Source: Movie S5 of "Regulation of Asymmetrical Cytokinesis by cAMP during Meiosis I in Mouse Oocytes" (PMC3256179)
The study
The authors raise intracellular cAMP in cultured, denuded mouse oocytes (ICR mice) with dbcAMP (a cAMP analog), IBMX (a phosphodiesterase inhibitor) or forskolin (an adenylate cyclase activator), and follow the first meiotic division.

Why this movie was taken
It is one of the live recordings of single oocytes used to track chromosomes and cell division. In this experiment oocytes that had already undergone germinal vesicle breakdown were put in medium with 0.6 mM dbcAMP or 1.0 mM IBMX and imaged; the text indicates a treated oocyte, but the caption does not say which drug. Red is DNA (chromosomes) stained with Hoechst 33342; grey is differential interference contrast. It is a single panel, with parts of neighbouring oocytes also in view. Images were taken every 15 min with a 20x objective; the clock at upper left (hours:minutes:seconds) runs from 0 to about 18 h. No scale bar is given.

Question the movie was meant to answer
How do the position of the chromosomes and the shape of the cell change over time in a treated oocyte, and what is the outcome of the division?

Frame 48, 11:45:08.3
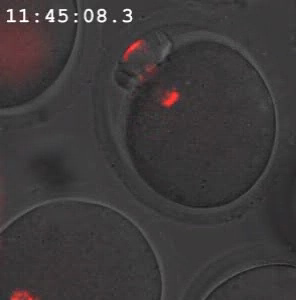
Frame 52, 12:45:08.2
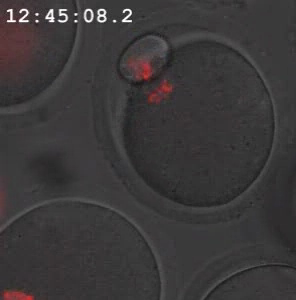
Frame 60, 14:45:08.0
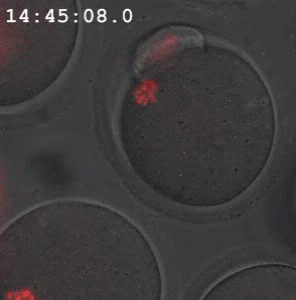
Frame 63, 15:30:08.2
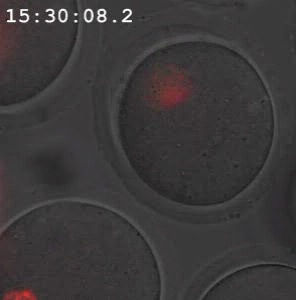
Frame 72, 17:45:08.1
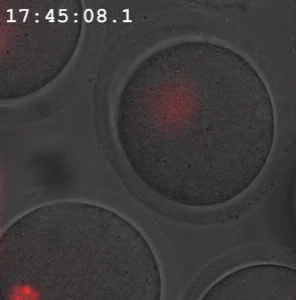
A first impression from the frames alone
A nearly finished asymmetric division is undone: the polar body is taken back about three hours after it formed. Frames: a small cell with its own dark border and chromatin forms by 11:45, looks separate at 12:45, flattens by 14:45 and is gone by 15:00. The oocyte contour is then round and a second chromatin clump lies inside it. No border returns by 18:00. Inference: cytokinesis failed late by reopening, which is different from spindle positioning failing or the furrow never forming. The egg would then keep both anaphase I products. Whether raised cAMP is the cause cannot be read from one cell.

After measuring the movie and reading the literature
Polar body taken back three hours after forming
In this one mouse egg the small cell that normally discards half the chromosomes stays out for about three and a half hours, then flattens and appears to merge back into the egg, an outcome that the paper itself reports and counts as cleavage-furrow regression.

First the limits: there is no z-stack, membrane marker or midbody marker, so it cannot be proved that the two cells became one, and the drug cannot be blamed for one cell. With that said, the event is clear in 1 of 1 central oocyte, and the paper already reports it.

A mouse oocyte ends meiosis I by pinching off a tiny polar body with half its chromosomes. Here protrusion starts at 11:00-11:15. At 11:30 two neighbouring protrusions are present with chromatin at the neck; the first reader missed the second. One is lost within 15 min. The other becomes a bordered small cell, flattens from 14:15 and is gone at 15:00. In that frame two compact chromatin clumps of similar signal lie inside a smooth contour (24,389 and 24,541). Red outside the contour drops from 19,688 to 3,095 in the same step and stays low. That drop is not proof on its own: in Movie S1 the same measure falls although the polar body visibly remains. Total red also rises at that step, which I take as focus. The case therefore rests on the lost border plus the second inside clump.

The best reading is late furrow regression. Movie S3 repeats it in a small polar body, which opens broadly into the egg at 18:15 and is gone by 18:30. S4 shows it for a near-symmetric furrow; S1 and S2 complete division. That is 2 of 4 author-chosen movies, not a rate. The main rival is a body that moved out of focus. A neighbour in S1 shows this can look deceptive, but there a crescent and blurred patch persist; here neither does.

Why the neck reopened is untested. In the paper 20 of 24 regressions had lagging chromosomes at anaphase/telophase, yet 18 of 36 treated oocytes with lagging still divided. Controls also regress: 7.5% against 22% and 17.3%, p = 0.051 and 0.15; only mixed-protocol pooling makes the difference strong.

The S5 caption says the oocyte has 'two simultaneous formed cleavage furrows that regressed sequentially' and the text gives two such oocytes. Figs 3C and S2C show, and Figs 3E, S2E and S3 count, regression. The nearest known result is thus the source paper, PMC3256179. What is left is a persistence time of about 3.5 h here and 5 h in S3, from two selected cells. Low interest.

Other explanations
1. Polar body moved above or below the focal plane (about 7%, raised after the recheck). For: single plane; a neighbour in S1 has an extruded body that blurs and slides over the egg yet stays present as a rim crescent and blurred texture to the end. Against: here no crescent or blurred patch remains through f73, and a second compact clump appears inside the contour; authors score regression. Not strictly excluded.
2. Abscission finished, then cells re-fused (about 2%). For: body looked separate near 12:45. Against: chromatin in the neck earlier. DIC cannot separate it from reopening.
3. Polar body lysed (about 1%). Against: compact second clump inside at f61; no debris.
4. Splice, stage jump or repeated frame (<1%): drift and frame differences normal.
5. Light plus Hoechst rather than drug as the trigger: a rival to cause, not to the event; controls stained and imaged alike regress in 4 of 53, so it cannot be excluded for one cell.

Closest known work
Nearest: PMC3256179, the source paper (opened, passages and figures): same event, same movie, counted. Nothing qualitative is left as new; only persistence times (about 3.5 h here, about 5 h in S3) are not tabulated in what I read.
PMC3072972 (opened, passages): Arp2/3 inhibition, cytokinesis failure with telophase I arrest; no reabsorbed body in those passages.
PMC3878103 (opened, passages): MKlp2 inhibition, failure of extrusion; not late reabsorption.
PMC5430445 (opened, passages): empty second polar bodies in XY oocytes, meiosis II; different.

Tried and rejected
DIC texture as a polar-body detector failed. Red outside the contour as a stand-alone test was rejected: it also falls in S1 with the polar body retained. Total-red conservation failed, probably from focus. Drift and repeated-frame artefacts not found. Drug effect within the matched set not clear. Neighbour in S1 checked as a possible control regression: its body blurs and moves over the egg but is still visible at the end, so not counted. Three searches gave nothing closer than the source.

